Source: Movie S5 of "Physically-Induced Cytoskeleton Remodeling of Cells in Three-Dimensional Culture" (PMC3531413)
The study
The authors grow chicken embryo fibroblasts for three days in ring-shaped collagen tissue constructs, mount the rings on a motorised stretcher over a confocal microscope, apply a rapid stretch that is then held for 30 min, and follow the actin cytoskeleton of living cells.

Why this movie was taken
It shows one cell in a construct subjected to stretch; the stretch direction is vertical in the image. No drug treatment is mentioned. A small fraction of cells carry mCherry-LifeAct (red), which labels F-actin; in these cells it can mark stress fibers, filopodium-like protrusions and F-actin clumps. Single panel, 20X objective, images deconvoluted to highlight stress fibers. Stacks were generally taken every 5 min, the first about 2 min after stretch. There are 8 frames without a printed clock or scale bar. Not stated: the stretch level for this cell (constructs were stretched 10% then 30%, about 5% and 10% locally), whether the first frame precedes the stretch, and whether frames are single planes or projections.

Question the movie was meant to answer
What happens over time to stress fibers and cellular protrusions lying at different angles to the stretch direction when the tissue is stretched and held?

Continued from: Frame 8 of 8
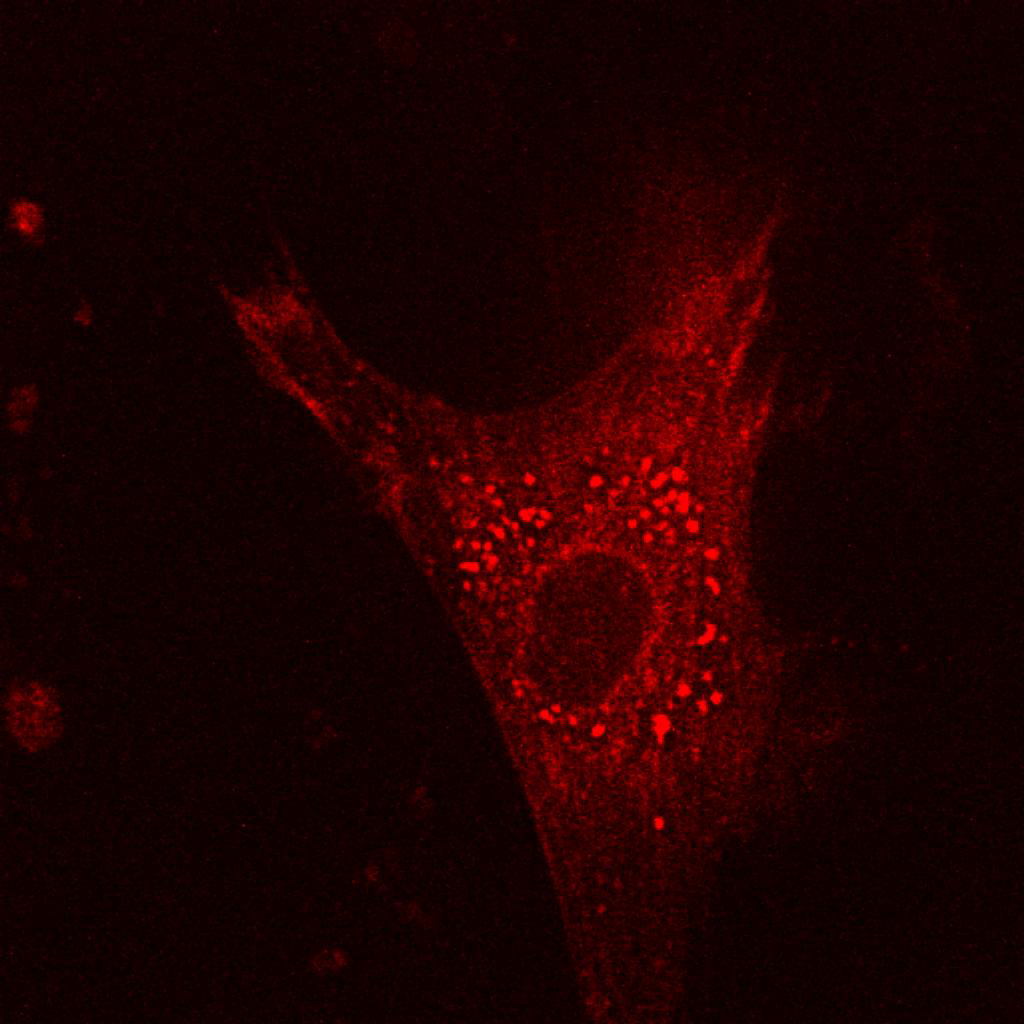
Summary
This fibroblast balances myosin-driven tension in its stress fibers against adhesions to collagen, and a held stretch tests that balance. Intervals were probably about 5 min, so the eight frames cover roughly 35 min. In frame 1, LifeAct shows many fibers along the stretch axis, a few crosswise ones, two arms joined by a tense arc, a slanting side protrusion and a fine, nearly crosswise process below the smaller arm. No sudden 5–10% elongation appears, so the stretch step was probably not captured. In the same paper's Movie S1, a comparable step is obvious.

Through frame 5 (about 20 min), the axial bundles stay continuous while thin peripheral actin fades, and the nearly crosswise process shortens to a stub. From frame 6 (about 25 min), the presumed nucleus is sharply outlined, and surface fibers and edge clumps vanish together, probably because the section lies deeper. By frame 8, trunk fibers and the side protrusion are mostly lost from view.

Throughout, clumps above and below the nucleus draw closer along the stretch axis, by about 1% per interval at first and 2–3% later, for a total of roughly 10%. Neighbours across the field change by only about 1–2%.

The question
The movie answers only partly. Frames 1–5 show axial stress fibers persisting with little loss of contrast and no snapping or recoil. The clearest off-axis change is the process below the smaller arm, about 70° from the stretch axis. It shortens in frame 4, is a stub in frame 5 and is gone in frame 6, while the edge and prongs of the adjoining arm remain visible and a small spike appears at its tip. This fits preferential retraction of crosswise processes, but it is one process. The other structures do not sort by angle: the slanting side protrusion and the tips of the larger, near-axial arm both fade, and the crosswise fiber at the smaller arm dims, brightens and dims again. From frame 6, changing depth and a drop in image brightness remove fibers from view, so true disassembly cannot be separated from imaging effects. Without a known pre-stretch frame, the immediate response is also missing.

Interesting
The region around the nucleus shortens roughly 10% along the stretch axis, with little crosswise change. Through frame 5, the upper clumps move toward the nucleus and away from the arc, which stays with the matrix. The cell could be compacting its centre between anchored ends, or recoiling as axial fibers weaken. I am fairly sure of the shortening in projection but unsure of the cause, since local tilt could contribute. Full stacks with a nuclear label, with and without blebbistatin, would test this.

Clumps around the nucleus keep their arrangement and stay bright while edge clumps disappear. They may simply lie deeper, or be a separate population, perhaps lysosomes holding mCherry, which resists acid quenching and stays fluorescent there (PMC3931630), instead of F-actin. My confidence is low to moderate. LysoTracker, phalloidin staining and LifeAct-GFP would distinguish these.

A row of faint dots extends outward beside the side protrusion from the first frame and remains as the protrusion fades. It could be a beaded retraction fiber left on collagen, or part of another process. My confidence is low. A membrane label with collagen reflection imaging would show whether it connects to this cell.

